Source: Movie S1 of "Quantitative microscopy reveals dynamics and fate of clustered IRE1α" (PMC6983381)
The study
The authors use quantitative live and fixed microscopy to study how IRE1, a stress sensor in the endoplasmic reticulum (ER) membrane, is distributed in human and mouse cells during ER stress.

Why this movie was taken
It follows individual living cells over a long stress treatment and shows the output of the automated image analysis. The cells are human U-2 OS cells with endogenous IRE1α knocked out, carrying a doxycycline-inducible fluorescent IRE1 (IRE1-mNG), treated with tunicamycin to cause ER stress. Left: raw confocal data, IRE1-mNG in white, Hoechst-stained nuclei in blue. Right: outlines drawn by the software for the same field, with ER masks (one per cell) in magenta, nuclei in cyan/blue, and objects it classes as IRE1 clusters in green. Images are z-stack projections, one every 5 min; the printed clock (hh:mm) runs from 00:00 to 16:35. The exact delay between adding the drug and 00:00 is not stated. Scale bar 10 µm.

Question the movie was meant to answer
How does the distribution of IRE1 in individual cells behave over many hours of ER stress, does it differ between cells, and how well do the software outlines match the raw images?

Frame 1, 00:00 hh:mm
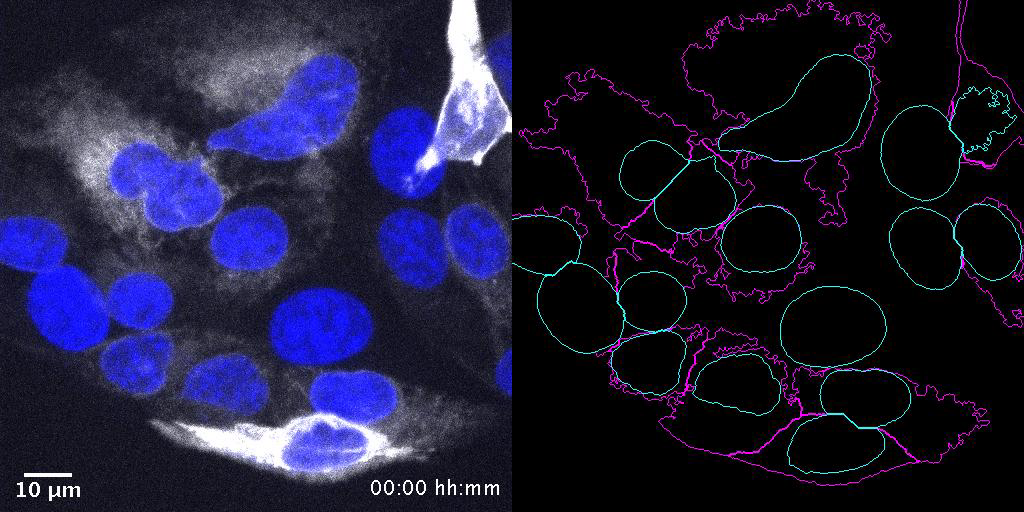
IRE1 spans the ER membrane, with a luminal domain that senses misfolded protein and a cytosolic kinase/RNase. From other work, stressed IRE1 self-associates, trans-phosphorylates and splices XBP1 mRNA, which raises the cell's folding capacity; in some cells it also gathers into large, visible clusters. Tunicamycin drives this by blocking N-glycosylation, so new glycoproteins misfold in the ER. Because endogenous IRE1α is knocked out, IRE1-mNG is the cells' only IRE1α, and the movie asks which cells cluster it, when, and for how long.

At 00:00 IRE1-mNG is still spread through the ER: it forms a hazy, fine-textured network, densest beside the nucleus, fading toward the periphery and tracing some nuclear rims. No puncta stand out, and the software marks no clusters. This does not show that IRE1 is inactive, since small oligomers would look diffuse, and saturation in the two brightest cells could hide foci.

Expression already varies widely: those two cells are loaded with IRE1-mNG, several have moderate levels, and others show almost none beyond their Hoechst-stained nuclei, probably from uneven transgene induction. The outlines follow moderate cells fairly well, but some dim cells get no ER mask, and a lobed nucleus, or two touching nuclei, is split between two masks.

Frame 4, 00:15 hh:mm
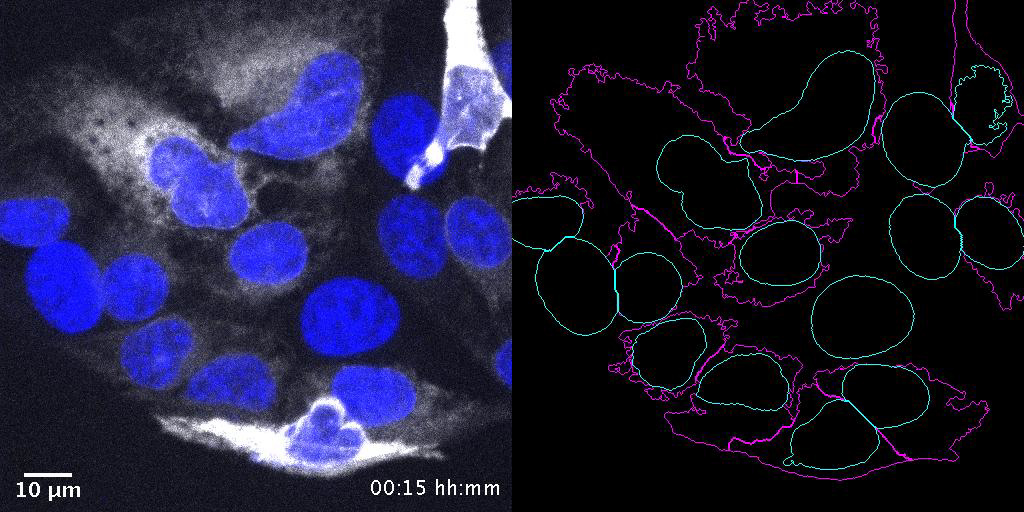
IRE1-mNG is still dispersed through the ER at 15 minutes: no puncta separate from the network and the software marks no clusters, so visible clustering has not begun in the cells that can be judged.

The cells themselves are changing. In the cell with the lobed nucleus, small round gaps open in the IRE1-mNG haze by 00:10 and are still there at 00:15. IRE1-mNG is excluded there, so they are probably lipid droplets, endosomes or lysosomes pressing into the ER, or early vacuoles; since the network also looks crisper, a focus shift may simply have revealed them. The very bright lower cell folds its nuclear envelope into distinct lobes outlined by IRE1-mNG, first as one arch at 00:05, perhaps as its cytoskeleton contracts around the nucleus.

From 00:05 the software traces the previously split nucleus as a single lobed one, while ER masks of dim cells still fluctuate near the detection threshold.

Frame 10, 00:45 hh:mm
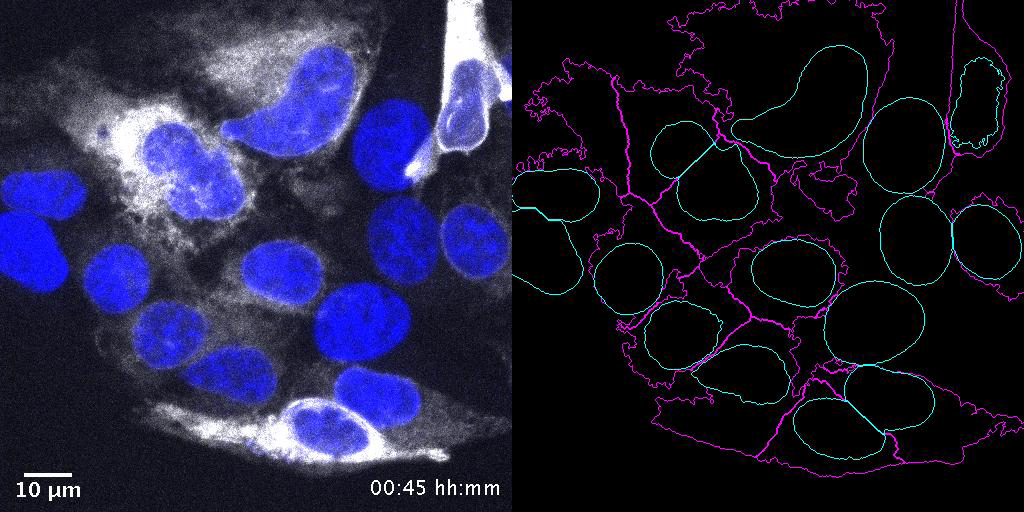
IRE1-mNG still occupies a continuous ER network, with no lasting clusters by 00:45. Its distribution is shifting most in the cell with the lobed nucleus: signal builds steadily around the nucleus from about 00:25 while the outer haze thins, and ragged strands appear on the opposite side. The ER is probably drawing inward, perhaps with continued IRE1-mNG synthesis; a change in cell height or focus could contribute. The strands look like ER tubules and small sheets rather than isolated foci.

Most of the small gaps in this cell are gone by 00:25, leaving one larger one, so spreading vacuolation looks unlikely. The bright lower cell's nucleus smooths into an oval by 00:35, so its folding was reversible, consistent with passing mechanical strain.

The software marks two tiny clusters only at 00:40, on the bright cell's process but within its neighbour's mask: probably false positives. It also splits the lobed nucleus again.

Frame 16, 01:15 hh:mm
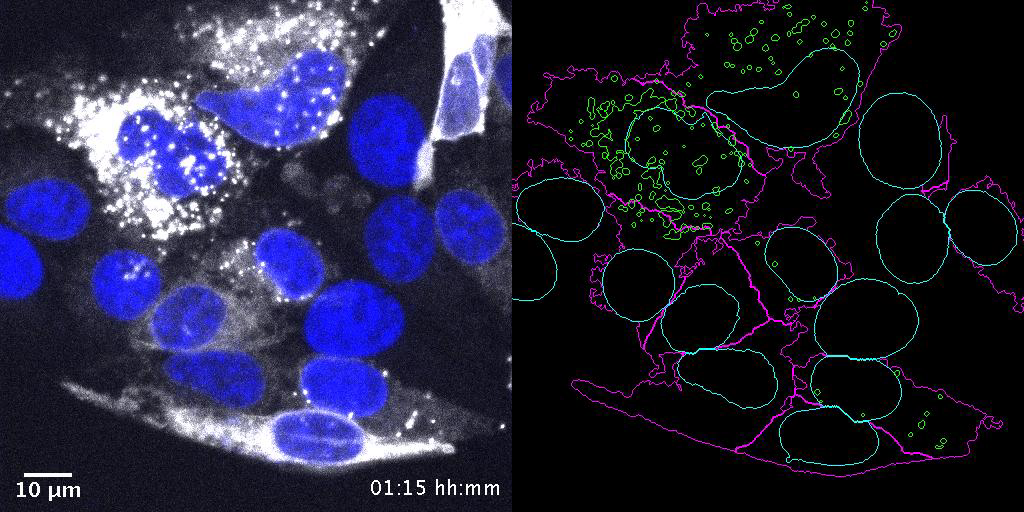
IRE1-mNG now condenses from the diffuse ER network into visible clusters. The cell with the lobed nucleus leads: fine puncta appear at 00:50-00:55, then multiply and brighten until clusters crowd its perinuclear ER by 01:15. As they grow, the haze over its nucleus clears, so existing IRE1-mNG is probably diffusing into them, and some may be merging. The spots over nuclei likely sit in ER or nuclear envelope above or below, given the projection.

The cell with the bent nucleus follows almost immediately. The bright lower cell's dim neighbour shows scattered clusters from about 01:00, and the central oval-nucleus cell by 01:10. Spots also appear over the small round nucleus on the left from about 00:55; they may belong to that dim cell, or to a strand of the lobed cell's ER that reaches over it. Clustering thus starts within minutes but is staggered between cells. The two brightest cells show no clear clusters, though saturation could hide them.

The software lags in the bent-nucleus cell, marking clusters only from 01:05, joins crowded ones, and briefly marks false ones in the upper bright cell at 00:55. The bright lower cell's nuclear envelope creases again.

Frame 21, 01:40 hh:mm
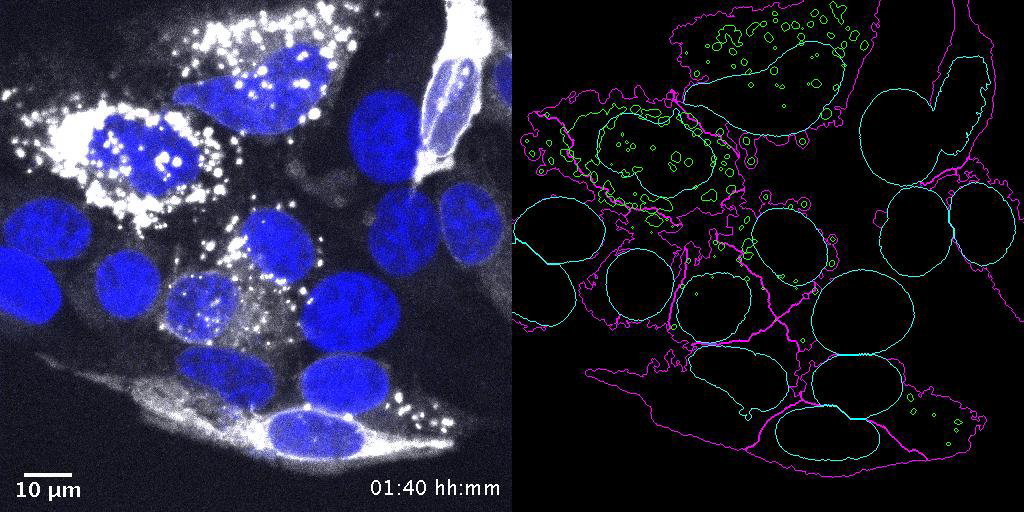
IRE1-mNG clusters are now coarsening in the early responders while another cell begins to cluster. In the lobed- and bent-nucleus cells, fine puncta give way to fewer, larger, rounder clusters, most clearly over the nuclei by 01:35-01:40. Clusters probably meet and fuse as they move with the ER, though growth of large ones at the expense of small ones would look similar; 5-minute sampling cannot separate these.

The moderate cell below the central oval-nucleus cell stays diffuse through 01:30, shows fine specks at 01:35 and distinct puncta by 01:40. That abrupt switch suggests a threshold in local IRE1 concentration or stress, reached at different times in different cells.

The spots over the small round nucleus on the left gather into one by 01:20, then fade and vanish by 01:40, perhaps by dissolving or moving out of focus. The lobed cell's ER draws back from this nucleus over the same minutes, so the spots may instead have been carried off with an overlying strand.

The two brightest cells still show no clear clusters. The software marks few of the new puncta, and at 01:40 fuses one bright cell's nucleus with its neighbour's.

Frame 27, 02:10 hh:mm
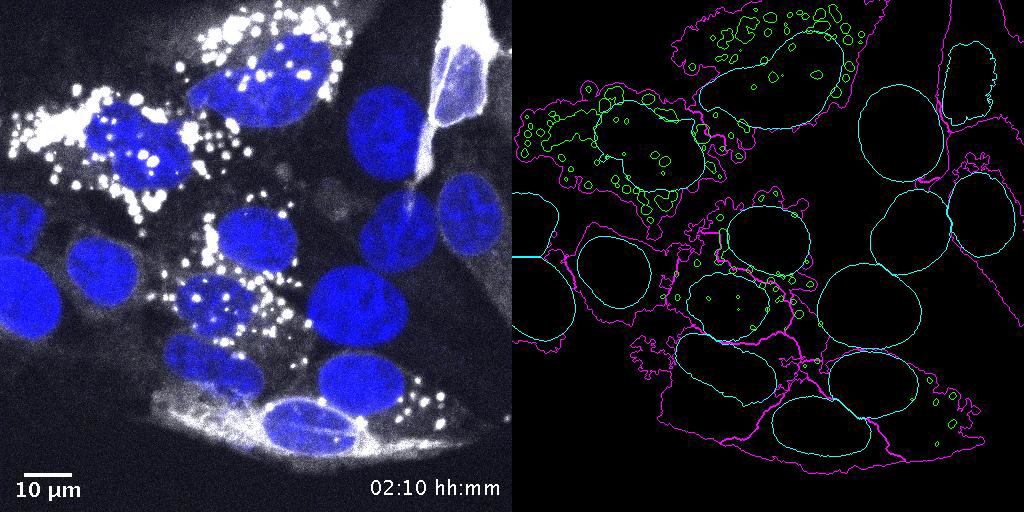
IRE1-mNG keeps consolidating into fewer, larger clusters, and the moderate cell below the central oval-nucleus cell repeats the earlier sequence. Its fine puncta at 01:40 become larger and rounder by 01:55-02:10 while the haze over its nucleus clears, so diffuse IRE1-mNG is probably still feeding clusters as they merge. Coarsening thus follows within about half an hour of onset here too.

In the lobed-nucleus cell, the crowded perinuclear band breaks into separate large clusters with gaps between them. Over its nucleus, a group of spots reduces to a few big ones, which favours merging; yet two that appear joined at 02:00 look distinct at 02:05, so contact in projection does not prove fusion.

The two brightest cells still show no clear clusters. The lower one is losing diffuse IRE1-mNG, with its saturated area now less than half that at 00:00, so saturation hides less of its ER; protein turnover or thinning of the cell could explain the loss. It also loses its long thin process by 02:10, probably through retraction. The small round-nucleus cell stays cluster-free.

The software now catches more of the moderate cell's clusters, but briefly marks false ones in the upper bright cell at 01:45.

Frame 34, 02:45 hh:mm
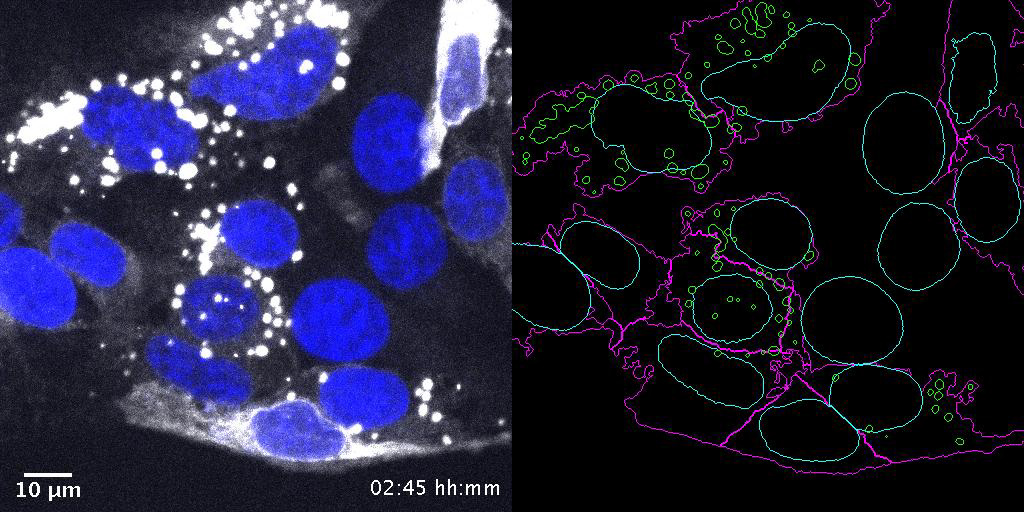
Growing IRE1-mNG clusters are now moving as well as coarsening, drawing in around the nuclei. In the moderate cell, clusters scattered well beyond the nucleus at 02:10 become fewer, larger bodies ringing it closely by 02:45, while only small ones remain over the nucleus. The lobed nucleus also clears: clusters over it fall away from about 02:30, leaving large ones at its edge. The ER carrying the clusters is probably contracting or being pulled inward, bringing them into contact and helping fusion; nuclear movement could contribute, and perhaps large clusters fit poorly above the flat nucleus.

Packing does not guarantee one round body, since the lobed cell's arm and the patch beside the central oval nucleus stay crowded and irregular.

The two brightest cells still lack clear clusters. The upper one shortens its lower process, while the lower one regrows a long tapering extension from 02:20, so its earlier retraction was temporary.

At 02:45 the software misses large isolated clusters between the lobed and central cells because they lie outside every ER mask.

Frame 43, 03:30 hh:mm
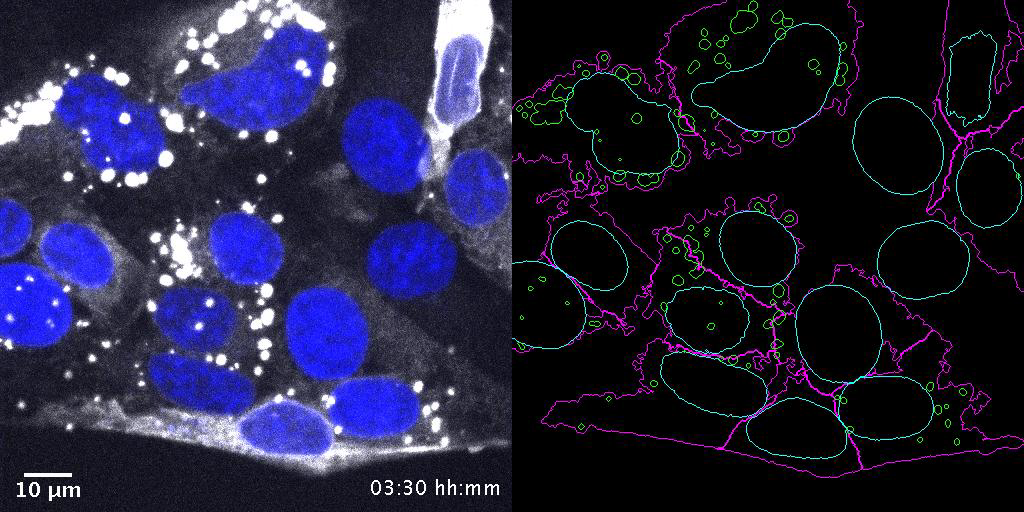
Another cell is starting to cluster IRE1-mNG while the earlier ones keep coarsening. The dim large-nucleus cell at the left edge has no puncta over its nucleus at 02:50, shows faint ones by 03:00 and brighter ones by 03:15, with more gathering below. A few puncta also appear in the dim right-edge cell beside the upper bright one. The large-nucleus cell's small-nucleus neighbour, which had shown spots over its nucleus only briefly around 01:15, has visibly more diffuse IRE1-mNG yet stays dispersed, as do the two brightest cells. Total IRE1 level alone therefore does not set the onset; local ER stress or other cell-specific factors probably contribute.

In the moderate cell, several spots over the nucleus reduce to two by 03:00, which are still there at 03:30. The lobed cell also keeps a large cluster over its nucleus, weakening my idea that large ones fit poorly there. Along this nucleus, an elongated body at the upper side rounds up, consistent with fusion, but one below resolves into separate clusters. The patch beside the central oval nucleus looks looser at 03:30, perhaps as its ER rearranges.

The software catches only some of the left-edge cell's puncta, from about 03:10.

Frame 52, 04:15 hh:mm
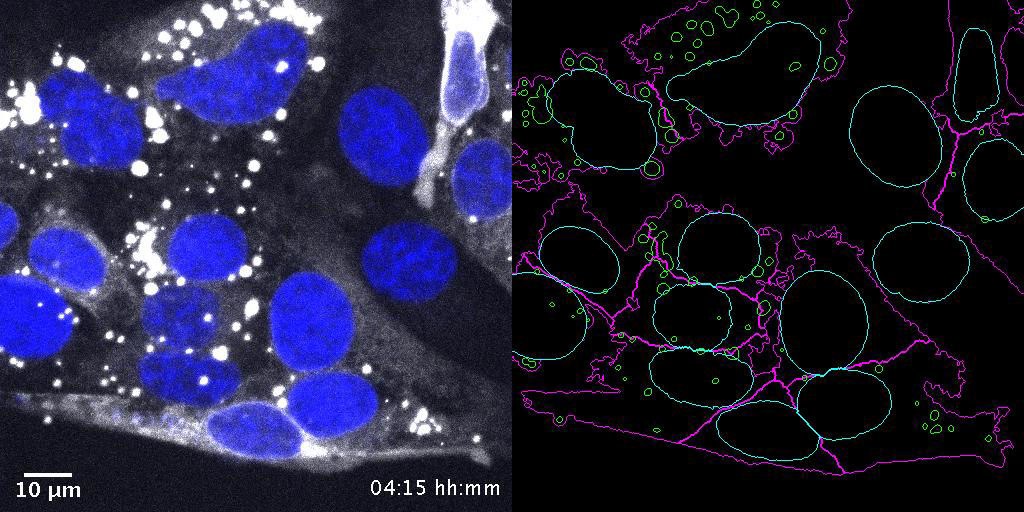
IRE1-mNG clusters are still consolidating, but some now spread away from the nuclei. In the moderate cell, the chain of large clusters beside the nucleus shortens through contacts until one dominant body remains by 04:10, consistent with fusion, though others drift below the nucleus. One of its two spots over the nucleus slides to the nuclear edge by 03:55, and a single spot comes to lie over the tilted nucleus below by 04:00. Meanwhile clusters string out above the central oval nucleus, and many small puncta scatter below the bent-nucleus cell, so the earlier inward gathering was not one-way; the ER probably keeps rearranging and carries clusters with it.

IRE1-mNG levels are converging. The large oval-nucleus cell gains diffuse IRE1-mNG without clear clusters, probably as the transgene keeps accumulating, whereas the lower bright cell has lost most of its saturated area. Since dim cells brighten, bleaching alone does not explain this; protein turnover or spreading and thinning of the cell could. Its ER now reads as a granular network with no clear clusters, so saturation cannot be the only reason none are seen. The left-edge small-nucleus cell also stays largely dispersed.

The software still misses clusters in gaps between ER masks.

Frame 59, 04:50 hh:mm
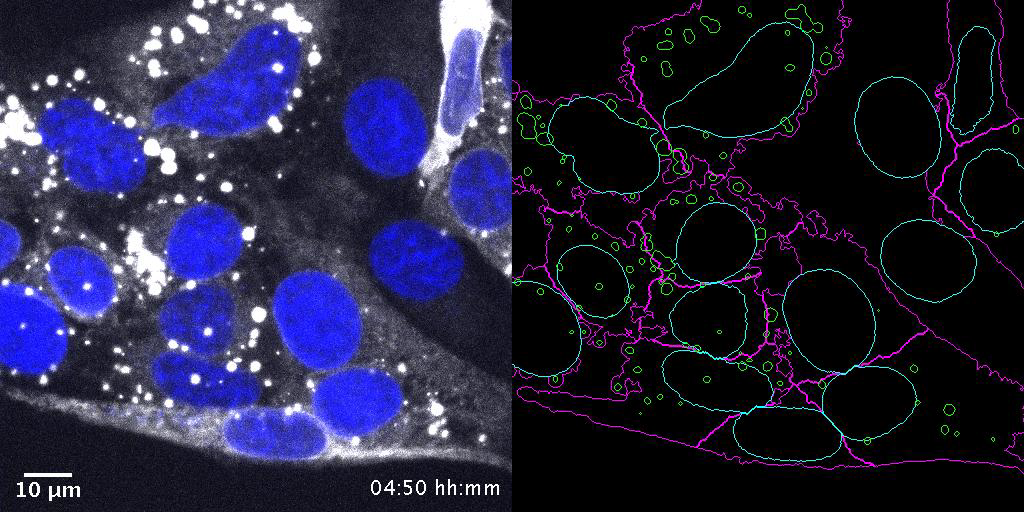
The left-edge small-nucleus cell, which had shown only a few passing spots about three hours earlier, now begins sustained clustering of IRE1-mNG, so it was late rather than unresponsive. Its perinuclear ER is a smooth haze with only faint specks at 04:15; distinct puncta appear over and around the nucleus by 04:20-04:25, then multiply and brighten while the haze thins by 04:50. Existing IRE1-mNG is probably condensing into clusters, although ER rearrangement could also thin the haze. Starting over an hour after its dimmer large-nucleus neighbour, it strengthens the case for cell-specific triggers beyond IRE1 level. The dim right-edge cell is also gaining clusters, which by 04:50 are numerous beside the upper bright cell.

Elsewhere, two clusters touching at the central oval nucleus become one round body by 04:45, consistent with fusion. Large clusters beside the lobed nucleus press together yet remain distinct, so contact need not lead to rapid merging.

The upper bright cell retracts its lower process after 04:30; neither bright cell shows lasting clusters.

The software picks up the new responder from 04:25 and marks many of its puncta by 04:50.

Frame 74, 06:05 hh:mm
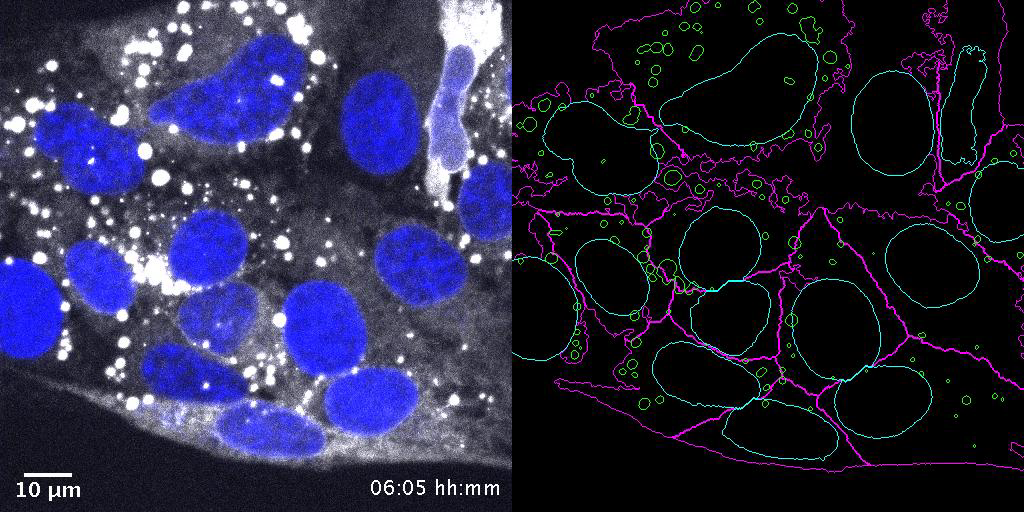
The late-responding left-edge small-nucleus cell now coarsens its IRE1-mNG clusters, as earlier responders did. Spots over its nucleus are mostly gone from 05:05, with only a small one returning now and then, and by 06:05 the perinuclear haze has thinned, leaving fewer, larger bodies at the nuclear edge. Clusters probably still gather diffuse IRE1-mNG and fuse as the ER moves. The right-edge cell has likewise built up clusters of mixed size.

Beside the lobed nucleus, a group of three pressed-together clusters becomes two large bodies by 05:15, consistent with fusion, so contact there was slow rather than unproductive. The dense patch beside the central oval nucleus remains irregular, even as its two flanking nuclei draw closer.

Many small puncta accumulate above the central nucleus from about 05:30, perhaps newly nucleated from continuing synthesis, though ER movement could deliver them.

The upper bright cell's nucleus develops a waist by 06:05, probably from squeezing as it shifts; neither bright cell clearly clusters.

The software extends ER masks to the dim oval-nucleus cell to the right, but outlines the dense patch only partly.

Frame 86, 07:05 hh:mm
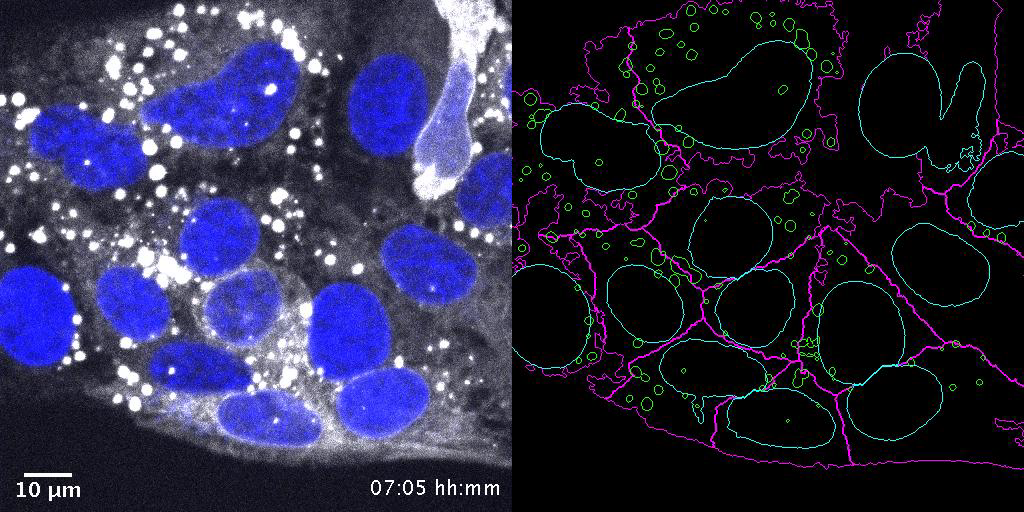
The cell just below the central oval nucleus is concentrating its ER around a reshaping nucleus. From 06:35, diffuse IRE1-mNG brightens between it and the large oval nucleus, then outlines the nuclear envelope more strongly as the nucleus turns from angular to round by 07:05. The ER is probably compacting as the cell draws in and thickens; new synthesis could add to it, and some of the haze may belong to the overlapping bottom cell. Clusters of many sizes lie within this haze, so diffuse and clustered IRE1 coexist in this area. A spot or two also lies over the bottom cell's nucleus, but may belong to this overlapping neighbour.

Above the central nucleus, fine puncta thin out while larger clusters group beside it, consistent with coarsening. Over the bent nucleus, two touching spots look like one body at 06:45 but are elongated again by 07:05, so apparent merging in projection can be overlap rather than fusion.

The upper bright cell's nucleus loses its waist by 06:35 and becomes pear-shaped, wide toward the cell's blunt lower end, so the squeezing was reversible.

The software outlines only some clusters in the bright haze, drops the upper bright nucleus at 06:55 and fuses it with its neighbour's at 07:05.

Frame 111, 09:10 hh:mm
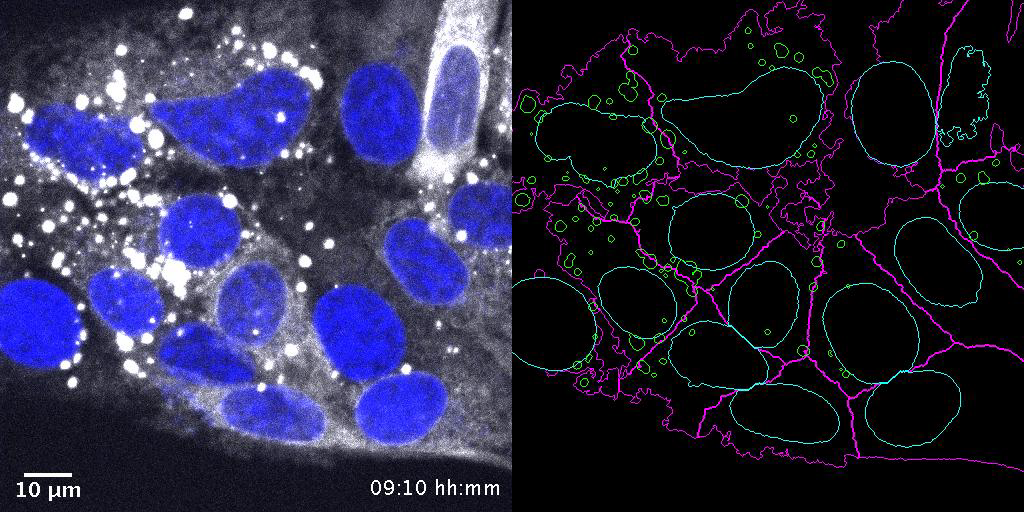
IRE1-mNG clusters are now being lost, not only coarsened, in some cells. In the haze beside the cell just below the central oval nucleus, many clusters at 07:05-07:25 dwindle to a few by 08:10-08:30, and diffuse ER signal dominates at 09:10. No large body forms to account for them, so IRE1-mNG is probably dispersing back into the ER; degradation or movement could contribute. Bleaching alone should also dim the haze. In other work, stress-induced IRE1 oligomers come apart under prolonged stress, in parallel with attenuated IRE1 activity (PMC9217129), which this movie cannot measure.

The bent-nucleus cell also loses many clusters above its nucleus, while several large ones at the nuclear edge persist. The group right of the central nucleus disappears, but its dense patch remains and clusters gather beneath the lobed nucleus: movement and loss coexist, with cell-specific timing.

The upper bright cell straightens its nucleus into an upright oval, without clear clusters. The software follows the cluster decline, but drops this nucleus at 08:10-08:30 and traces it raggedly afterwards.

